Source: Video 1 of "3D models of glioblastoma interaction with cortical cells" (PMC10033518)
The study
The authors build 3D culture models in which patient-derived human glioblastoma (GBM) cells are grown with primary cortical cells from newborn (postnatal day 0-1) rats, either without added matrix or in Matrigel, and ask how the two kinds of cells affect each other.

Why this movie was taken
It is part of the basic description of the matrix-free model. Cortical cells and GBM cells are first grown separately into spheroids in agarose micro-wells, then one GBM spheroid is transferred to a well with one cortical spheroid. Transmitted-light time-lapse on an Olympus IX73 microscope, single grey panel, no fluorescent marker shown. The paper does not say which spheroid in the frame is cortical and which is GBM, nor which GBM line was used. The printed clock runs from 00:00:00 to 49:50:00, read here as hours:minutes:seconds, so about 10 min between distinct frames. Scale bar 150 µm.

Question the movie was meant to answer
How do the positions, shapes and outlines of the two spheroids behave over about two days in the same well?

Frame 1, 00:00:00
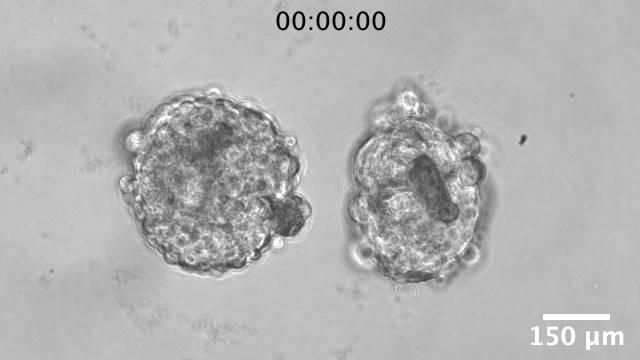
Two tissues share one non-adhesive well: a spheroid of newborn rat cortical cells (typically neurons, glia and their progenitors) and a spheroid of human glioblastoma cells. With no matrix and little grip on agarose, the cells' main footholds are each other. In spheroids generally, cadherin adhesion and actomyosin tension pull cells into a compact, rounded body, so two touching spheroids can behave like liquid drops and fuse. Tumour cells may also migrate into the neighbouring tissue. The experiment asks whether these two meet, reshape, or stay apart over two days.

At the start they are separate, with roughly 80–100 µm of medium between their nearest edges and no visible cell bridge, so any early influence would have to be through secreted factors. Both have already compacted. One is nearly round, about 400 µm across, with a scalloped rim of individual surface cells and a dense knob facing its neighbour. The other is smaller and oval, with rounded cells or blebs loosely attached around its edge, suggesting incomplete integration or shedding of dying cells. Its dark rod-like mass, like the knob, could be packed dead cells, debris or simply thicker tissue; transmitted light cannot decide. Nor does shape alone reveal which spheroid is the tumour.

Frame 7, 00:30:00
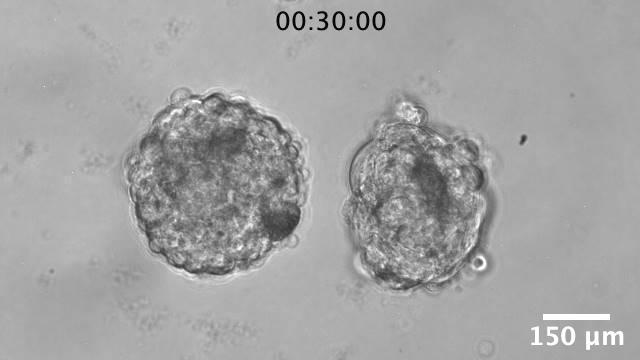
The rounder spheroid's profile smooths as its protruding knob sinks toward the rim, most simply because the spheroid is rolling. The knob stands out on a notched base for the first 10 minutes, then settles until by 30 minutes its outer face lies almost flush with the rim. Pale blebs elsewhere on the rim leave the profile while others come into view over the same half hour, as expected if the surface is turning on slippery agarose. Tissue surface tension could also help: new cell–cell contacts and cortical actomyosin reduce exposed surface, so neighbours may spread around the clump. Real absorption is not shown, because the knob stays just as dense and compact.

In the oval spheroid, the rod-like mass loses its sharp border through rotation, a focal shift or blending with the tissue. Its outline remains lumpy, with loosely held cells. The gap has not closed and no bridge has formed, so these changes are within each spheroid and need no contact between them.

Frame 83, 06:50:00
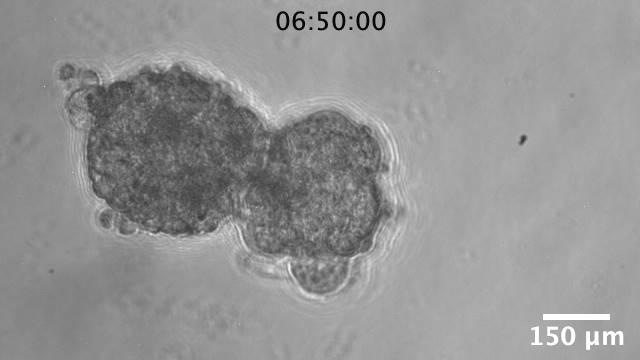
The two spheroids have met, adhered and begun to fuse. They first part, mainly as the rounder one moves away, and the gap reaches roughly 190 µm by 02:00. The oval one then crosses most of it: the edges come within about 40 µm at 03:50, reopen to about 75 µm and touch at 04:20. Debris on the well floor stays put, so this motion is real; rolling down a concave floor or small fluid movements could cause it. The faint wisp in the gap is a small out-of-focus body left where the knob stood at about 01:25. It barely moves while both spheroids do, so it is probably not a bridge pulling them together.

New junctions then probably zip the surfaces together. Contact spans about 100 µm at 04:25, 190 µm by 04:45 and 220 µm by 05:10, then widens only slowly, as expected when tissue tension must drag viscous, cohesive cells. While docking, the oval spheroid turns, bringing its pale clump into the notch and its rod-like dark mass toward the contact. A smooth outer skin and concentric inner contours are visible in this spheroid before contact.

The knob protrudes again around 00:55–01:25, leaves the facing rim, and a similar one shows on the far side by 03:15, which fits rolling. A rounded bud emerges on the smaller lobe. Mixing or invasion cannot be judged.

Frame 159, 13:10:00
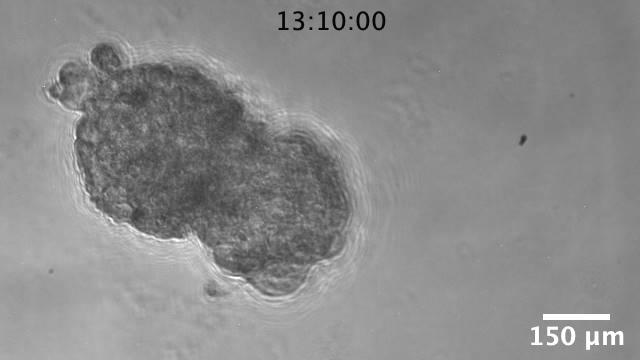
The fused pair is rounding up as a single tissue: the neck widens from about 225 to 300 µm and the notches on either side become shallower. Widening is slight before about 08:40 and steadier afterwards, and late rotation of the whole pair, roughly 15–20°, adds some uncertainty. Turning together confirms a firm mechanical bond. Surface tension from adhesion and cortical actomyosin probably drives the rounding, while cell rearrangement within the viscous tissue sets its hours-long pace.

The dark mass the smaller lobe brought to the contact lies at the neck, close to a second dark zone in the larger lobe. From about 10:00 they overlap, and by 12:15 they read as one patch. Tissue drawing together could do this, but so could overlap in projection.

The bud loses its narrow base by about 08:00–09:00, but a boundary still sets its pale tissue apart at 11:20. It ends as a broad, low bulge, so it may be a clump spreading onto its host or rolling. At the far end of the larger lobe, pale, rounded bodies remain outside, probably weakly adhesive or dying cells.

The two lobes now look nearly continuous, but without labels that shows coalescence, not cell mixing or tumour invasion.

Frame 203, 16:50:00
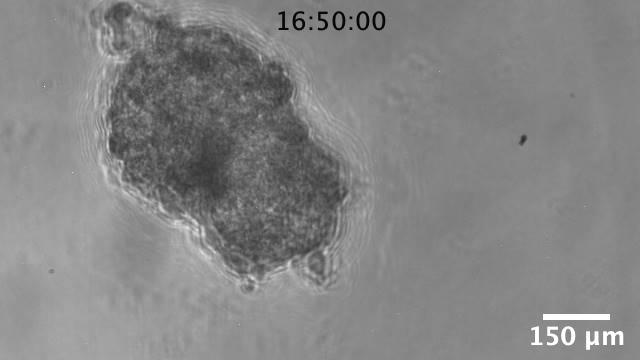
The fused pair keeps rounding up: its two lobes draw closer, the neck widens from roughly 300 to 330 µm, the body shortens by about a tenth and the side notches flatten, most clearly after about 15:00. The pair also turns another 20° or so as a unit, so changing viewpoint may account for part of this. The gradual pace still fits adhesion and cortical tension pulling against viscous tissue, with cells having to exchange neighbours.

The surface is less settled. A dark, rounded knob in the notch, on the larger lobe's side, stands out at 13:40–14:50 and then lies flat in the rim by about 15:30; its cells may help fill the notch, or it may roll out of profile. The smaller lobe's broad bulge sharpens, then largely flattens by about 16:15, while beside it a pale, rounded clump stands out increasingly on a narrow base. The pale bodies on the larger lobe also stay outside the compact tissue.

The dense patch at the junction, formed at least partly from the smaller lobe's original dark mass, becomes more distinct against that paler lobe. Thicker tissue, compacted cells or dead material could cause this, but the contrast tempers the earlier impression that the lobes had become nearly continuous.

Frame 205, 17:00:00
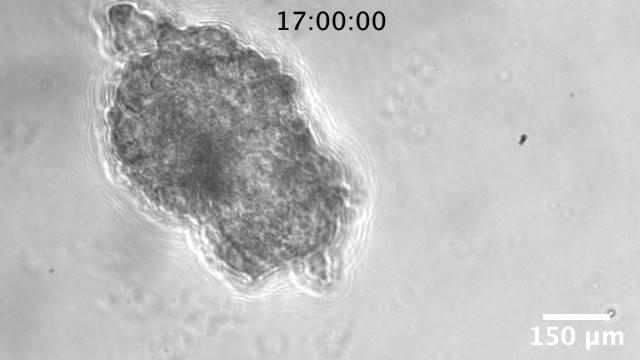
The fused pair holds its overall form over these 10 minutes. Neck width, tilt and the dense patch near the junction are essentially unchanged, as expected if rounding depends on cells slowly exchanging neighbours over hours. The outline on one side of the neck looks slightly straighter, but illumination brightens and focus appears to shift at the same time, so this is not secure evidence of further fusion. The crisper surface cells and grainier interior probably have the same cause and do not show loosening of the tissue.

The pale clumps at both ends stay attached, so the loosely integrated cells are neither absorbed nor shed as whole groups. A tiny round body at the tip of the smaller lobe is no longer distinct by 16:55. It may have detached, settled against the surface or left focus; a small rounded particle that appears far across the well by 17:00 cannot be traced to it.

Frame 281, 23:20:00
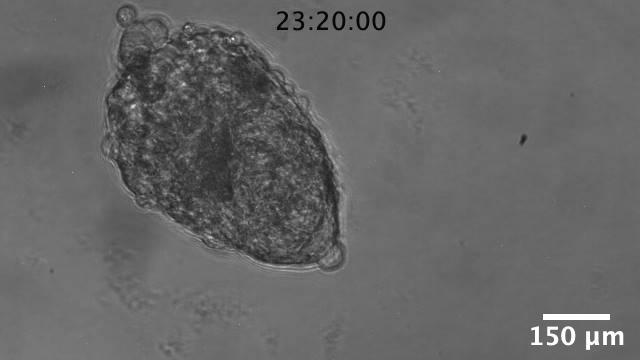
The fused pair loses its waist and becomes one tapered, egg-shaped body. One side notch flattens by about 18:15 and the other by about 20:00. Two changes combine: tissue at the old neck widens from roughly 335 to 375 µm, levelling off by about 20:00, while the outer part of the smaller lobe narrows from about 350 to 285 µm. Overall length does not visibly shorten. Tissue tension probably removes the sharply curved notches first, by moving tissue toward the neck; flattening of the side bulge and some rolling may add to the taper. The body rocks but returns close to its earlier tilt. Rounding the long axis requires slower cell rearrangement.

A smooth outline does not mean the tissues have mixed. The dense patch persists with a sharp edge, and the smaller lobe keeps a rounded inner contour bordered by a thin, darker rim along its flank; sharper focus at 23:20 helps reveal it. That rim could be cells from the larger lobe spreading over the smaller one, but this spheroid already had a smooth skin and concentric contours before contact, so it may simply have kept its own layering.

The smaller lobe's pale clump reduces to one rounded bleb, while translucent round bodies remain at the opposite end, perhaps swollen or dying cells.

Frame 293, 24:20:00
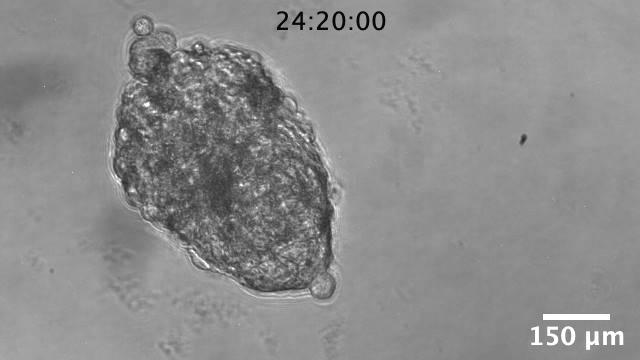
The fused body keeps its egg shape and overall length over this hour, so rounding along the long axis remains slow. It turns roughly 8° as a single unit, with the loosely attached bodies at both ends carried along, again showing that the tissue is mechanically joined.

The smaller lobe's rounded inner contour is clearest around 23:40, then becomes hard to follow, and the dense patch loses its sharp edge by 24:20. Local cell rearrangement at the junction could blur this border, but illumination and focus change together and surface cells become crisper, so mixing is not shown. The patch itself persists.

Integration at the surface stays incomplete. The bleb at the narrow end stands out as a rounder body, a small one appears on the flank from about 23:40–23:50, and the translucent clump at the broad end looks more sharply set off. These may be swollen, dying or weakly adhesive cells being squeezed outward, or bodies rotating into profile; none visibly detaches.

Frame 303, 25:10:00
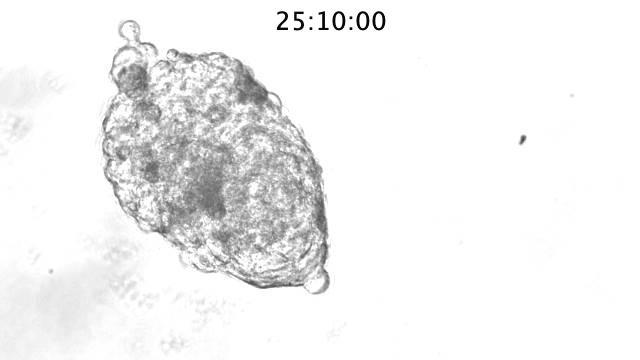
The fused body holds its tapered egg shape over these 50 minutes, drifting about 25 µm and turning only slightly. Rounding of the long axis has slowed to a near standstill, as expected if it depends on cells exchanging neighbours deep in viscous tissue. The pale interior at 25:10 comes from brighter illumination, not from thinning or loosening.

Correction: the smaller lobe's curved inner border is traceable again at 24:30–24:35, so its earlier loss probably reflected focus or illumination, not mixing. The dense patch beside it also persists, so the lobes may still be partly separate compartments.

At the broad end, the clump becomes more sharply set off, with a rounded dense mass at its base. The small body beyond it overlaps the clump from 24:30 to 25:00, then stands out on a narrow neck; swinging or rolling explains this more simply than regrowth. Cells along the nearby flank also look more scalloped. Weak adhesion or extrusion of dying cells could maintain this uneven surface, but none of the large bodies visibly detaches.

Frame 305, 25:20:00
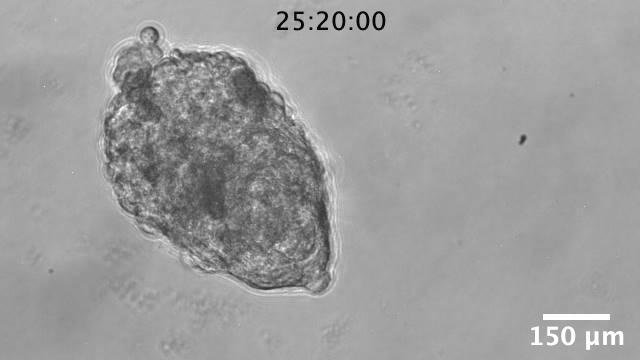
The fused body keeps its tapered egg shape and size over these 10 minutes. Its loosely attached surface bodies move more than the tissue does, as expected if weak tethers shift within minutes while packed cells exchange neighbours over hours.

At the broad end, the small body swings about 45 µm sideways, mostly by 25:15, and its narrow neck gives way to a seat close against the clump. This quick reversal supports swinging or rolling over regrowth. The bleb at the narrow end also becomes almost flush with the outline by 25:20. Neighbouring cells could be spreading around it, but a slight roll could tuck it behind the edge; the dense mass at the clump's base now overlaps the main body more, and the dark flank patch sits a little farther inside the rim, which fits rolling.

The dense patch at the junction persists, so the lobes show no new sign of mixing. The bright fringe around the tissue comes with the illumination and focus change; it is not a new cell or matrix layer.

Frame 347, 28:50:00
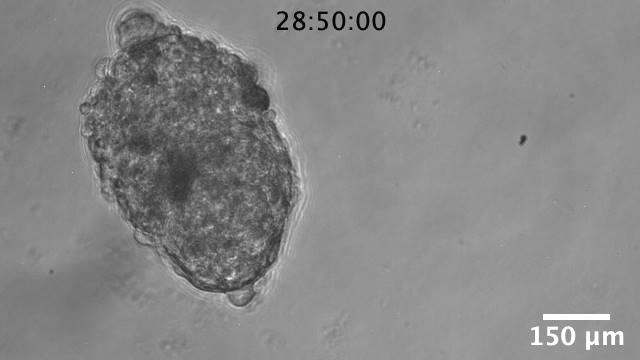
The fused body keeps its tapered form but rocks, then turns roughly 20° overall, mostly after 28:15. Its parts still move as one firmly bonded tissue. The narrow end looks blunter by 28:50, which could reflect slow, tension-driven rounding. Rolling about the long axis is also likely, though, because the dark flank patch comes into profile as a knob at the rim, so a change of view may explain some of the blunting.

Correction: the narrow-end bleb stands out again by 25:55 and persists, so it had probably been tucked out of view rather than spread over by neighbouring cells.

At the broad end, the small body swings, overlaps the clump by 27:40 and is no longer distinct by 28:15. It may have rolled behind, merged or detached. Several rounded bodies now dot the nearby flank, consistent with blebbing, extrusion of dying cells or rotation into view.

The dense patch stays compact beside the paler smaller lobe, so internal reorganisation remains slow and mixing unproven.

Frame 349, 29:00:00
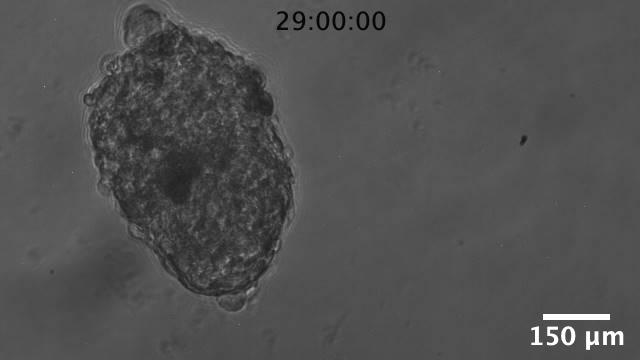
The fused body keeps its tapered shape and length over these 10 minutes, and turns only about 3–4°, mostly after 28:55. The dense patch barely shifts near the pivot while the end bodies and the dark flank knob move around it together, so the tissue still behaves as one bonded mass with no measurable rounding. The darker interior comes from dimmer illumination, not from compaction or cell death.

The thin rim along the smaller lobe's flank now resolves as a double contour, with a small pale cell or bleb still seated on it. This fits a distinct surface layer, either flattened cells of the same lobe or cells spreading from its partner, though the focus shift helps reveal it and identity cannot be told without labels.

The broad-end clump stands out slightly more, probably because rotation brings it into profile. It and the narrow-end bleb stay attached, so weakly integrated cells are neither absorbed nor visibly shed as whole groups.

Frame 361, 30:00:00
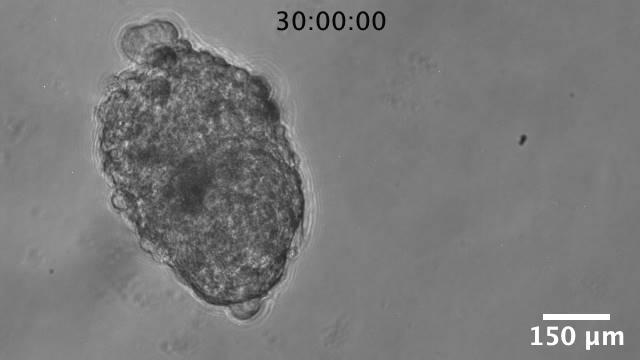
The smaller lobe still appears as a distinct compartment inside the fused body, about 25 hours after contact. Its curved inner border is more continuous from about 29:20 and by 29:50 arcs from the dense patch toward the flank. Adhesion has joined the tissues mechanically without visibly erasing their interface. Different cell–cell cohesion could keep them sorted, but single cells may still cross unseen, and changing focus and viewpoint help reveal the border.

The whole body keeps its tapered shape and drifts about 40 µm with little in-plane turning, so long-axis rounding remains slow. The broad-end clump widens into two pale lobes by 29:40, with a dense mass at its base, while the dark flank knob resolves into two bumps by 29:50. Rolling about the long axis probably exposes these surface bodies, although swelling or blebbing could contribute. The second pale lobe may be the small body lost at 28:15, making its earlier detachment less likely. The narrow-end bleb also stays attached.

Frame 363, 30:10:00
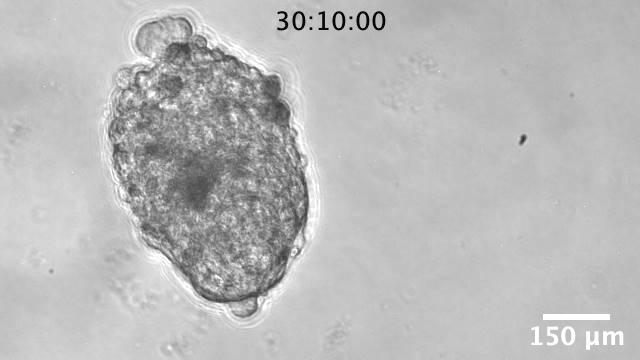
The fused body turns about 3–4° as one bonded tissue without measurably rounding further. The narrow end stays almost in place while the broad end and its clump swing roughly 30 µm. The dense patch and flank bumps move with it, so the packed interior keeps its arrangement while the whole body pivots, perhaps because the narrow end has more contact with the well floor.

The broad end's surface remains poorly integrated. The two dark flank bumps separate more clearly by 30:10, a pale round body stands out on the opposite shoulder, and the cleft beside the clump looks deeper. Slight rolling probably exposes these bodies, although blebbing or extrusion of dying cells may have produced them originally. No large body visibly detaches.

The smaller lobe's inner border becomes hard to trace from 30:05, just as illumination and focus change. Similar earlier losses reversed, and the dense patch persists, so this is not evidence that the two tissues have mixed.

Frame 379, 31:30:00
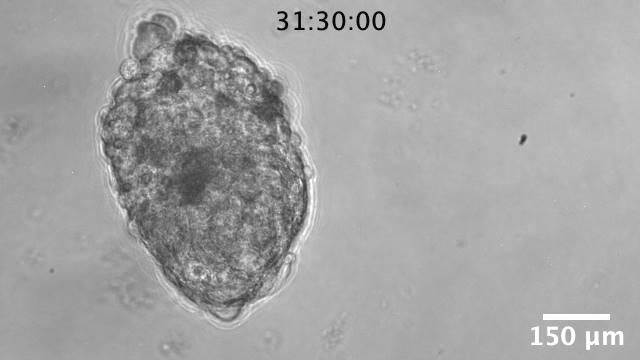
The fused body rocks and rolls as one bonded tissue rather than rounding further. It tilts by roughly 8° to 30:50 with its width essentially unchanged, then looks slightly wider and longer by 31:30, a change within minutes that fits a different view of the same body better than hours-long cell rearrangement. The dark flank bumps also move from the profile to partly inside the rim, while the broad-end clump's two lobes go from side by side to overlapping, both as expected from a roll about the long axis. The narrow tip shifts about 40 µm, which weakens my earlier suggestion that this end is held by the well floor.

The narrow-end bleb changes from a round body to a low cap by 30:50 and stays low. Cells may be spreading around it, but it has been hidden and re-exposed before, so rolling is at least as likely.

The dense patch persists, and curved contours beside the smaller lobe's flank become traceable again by 31:15–31:30, under a thin outer layer. This supports a lasting compartment and suggests the loss at 30:05 was optical, though single-cell invasion would remain invisible here.

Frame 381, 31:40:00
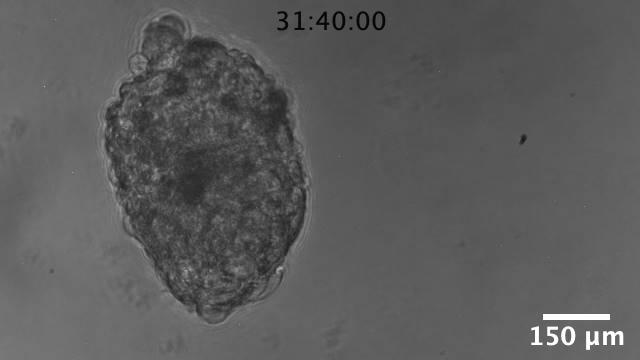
The fused body turns about 5° as one bonded tissue, mostly after 31:35, without measurable rounding. The broad-end clump and the narrow tip swing roughly 25–30 µm in opposite directions while the dense patch stays almost in place. This pivot near the middle further argues against the narrow end being anchored to the well floor. Loose contact with the agarose and small fluid movements are probably enough to turn it; no directed cell migration is needed.

The narrow-end bleb is again a more rounded cap by 31:40, so its earlier flattening was more likely rolling than cells spreading over it. On the nearby flank, a thin, translucent flap stands out with a rounded free edge. It may be a bleb or a poorly attached surface cell seen in profile, and it remains attached, as do the clump and its small round neighbour.

The smaller lobe's inner contours fade as illumination and focus change, which gives no new evidence of mixing.

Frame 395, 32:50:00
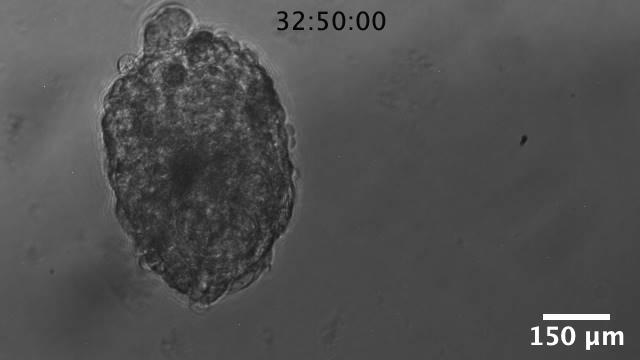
The fused body rocks and rolls as one bonded tissue without measurable rounding. It tilts about 5° further by 31:50, swings back roughly 15° by 32:15, then wavers and partly returns by 32:50, far faster than packed cells could rearrange. Its length is nearly unchanged and its width, if anything, slightly smaller, which fits a roll about the long axis.

The broad-end masses support this: the flank patch fades from the rim, while the dense masses near the clump's base become rounder and more distinct. The clump's lobes now look like one body, and its small round neighbour sits apart on the shoulder. The narrow-end bleb bulges until about 32:25, then shrinks in profile. Translucent blebs show on both flanks; exposure by rolling is as likely as fresh blebbing or extrusion of dying cells.

The smaller lobe's arcing contours are clear at 31:50 but lost by 32:15. Because the dense patch and flank rim persist, rolling and focus explain this better than mixing.

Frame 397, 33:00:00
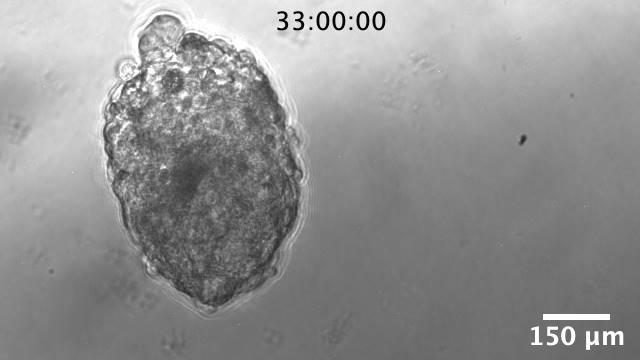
The fused body turns about 3–4° as one bonded tissue, nearly all after 32:55, without measurable rounding. The broad-end clump and the narrow tip shift roughly 20–25 µm toward opposite sides while the dense patch stays almost in place, so this is again a loose pivot near the middle rather than cell rearrangement.

The surface cells remain poorly integrated. On the flank near the old junction, two translucent bodies stay attached, and the lower one stands out as a rounded lip by 33:00. It may be a bleb, or the free edge of a thin surface layer; below it, the smaller lobe's rim still shows layered contours, consistent with flattened cells. The narrow-end bleb is barely distinct, leaving a more pointed tip, probably through slight rolling.

Rounded cells at the broad end become individually visible while the smaller lobe looks finer-grained. This could reflect different tissue organisation, but brighter illumination and shifted focus prevent reading it as new loosening or as evidence of cell identity.

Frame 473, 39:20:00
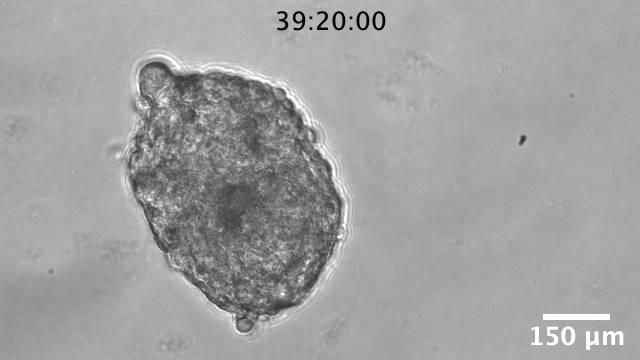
The smaller lobe keeps its own boundary inside the fused body, some 35 hours after contact. Its inner arc runs from the dense patch toward the flank from about 34:05 and is clearest at 36:10–38:15, even as the body turns. It is fainter at 39:20, but the patch remains. The lobes probably differ in cohesion or packing, although single-cell invasion would not show here.

The whole tissue tilts roughly 15–20°, mostly after 36:10. The pointed tip is already blunter by 34:05 and stays so, and the ratio of length to width falls from about 1.45 to 1.37. Rolling may contribute, but a change kept over hours of turning fits slow tension-driven rounding.

The broad-end clump ends as one rounded knob. Its small round neighbour becomes tucked beneath it rather than lost, and shows as a round body there at 39:20. A blurred body lies free beside the flank from 37:10, while that neighbour is still attached, and then stays put as the tissue moves. It could be a shed cell from elsewhere or debris uncovered as the tissue shifted. By 39:20 a bleb about 40 µm wide hangs from the narrow end, either extruded or rolled into view.

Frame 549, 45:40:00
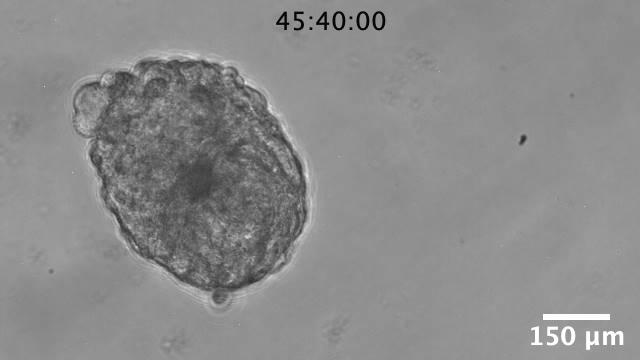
The fused body continues rounding slowly while still holding two compartments, some 41 hours after contact. It tilts further until about 42:30, then largely swings back by 45:40. At this similar tilt it is about 6% shorter and slightly broader, which fits tissue tension driving slow cell rearrangement, though rolling could contribute. It also drifts roughly 90 µm while debris on the well floor stays put.

The smaller lobe's inner arc is clear at 43:35–44:35 and still traceable at 45:40, sweeping from the dense patch toward the layered flank. Its return supports a lasting difference in packing or cohesion, but does not exclude single-cell invasion.

The narrow end loosens its hold on a surface body. The bleb there shrinks by about 41:00, and a dark, out-of-focus ball emerges at the same place. From about 41:30 to 44:20 this ball stands clear of the rim and barely moves while the tissue turns beside it; by 44:25 it is against the rim again and then travels with it. It may be a poorly adhesive or dying cell on a slack tether, or a detached one that touched again.

The broad-end knob swings outward, shows two lobes at 43:35, then settles against the flank as a paler, thin-edged body about 120 µm long, through rolling or swelling of dying cells. Small flank blebs come and go.

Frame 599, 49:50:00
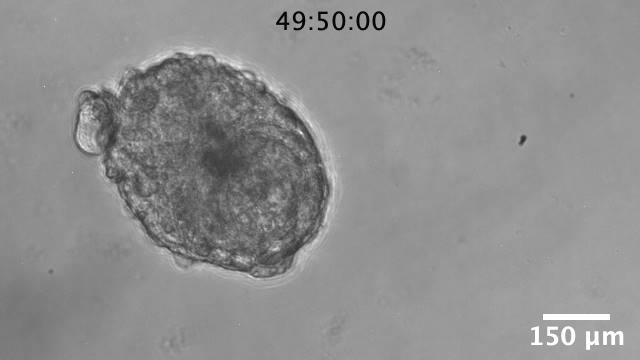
By the end, about 45 hours after contact, the two spheroids form one bonded, blunt egg-shaped tissue that has fused without visibly blending inside. The body swings roughly 35–40° by 47:45, then about half back. Its length-to-width ratio stays near 1.3, so tissue tension is now reshaping the packed interior very slowly at most.

The smaller lobe's inner arc recurs throughout, clearest from 48:25 to 49:05, when it curves from the dense patch around much of the lobe beneath a layered rim. This strengthens the case for a lasting compartment. In brain-like spheroids, less cohesive neurons spread over a glial core (PMC10520685), so the rim could be partial envelopment by the other lobe, or layering within one spheroid; the smaller lobe's concentric contours before contact favour the second. Without labels, neither identity nor single-cell invasion can be judged.

The surface stays active. The broad-end knob stands out as a round, thin-walled body with a small attached companion around 47:05–48:05, then lies elongated along the flank by 49:50. The narrow-end bleb stands off at 47:05, shrinks, and is indistinct by 49:10, where a thin translucent lip appears: rolling, flattening or loss are all possible. A slender projection rises from the flank for one frame at 48:25 and another near it at 49:05–49:10, either a bleb or a short-lived cell process.

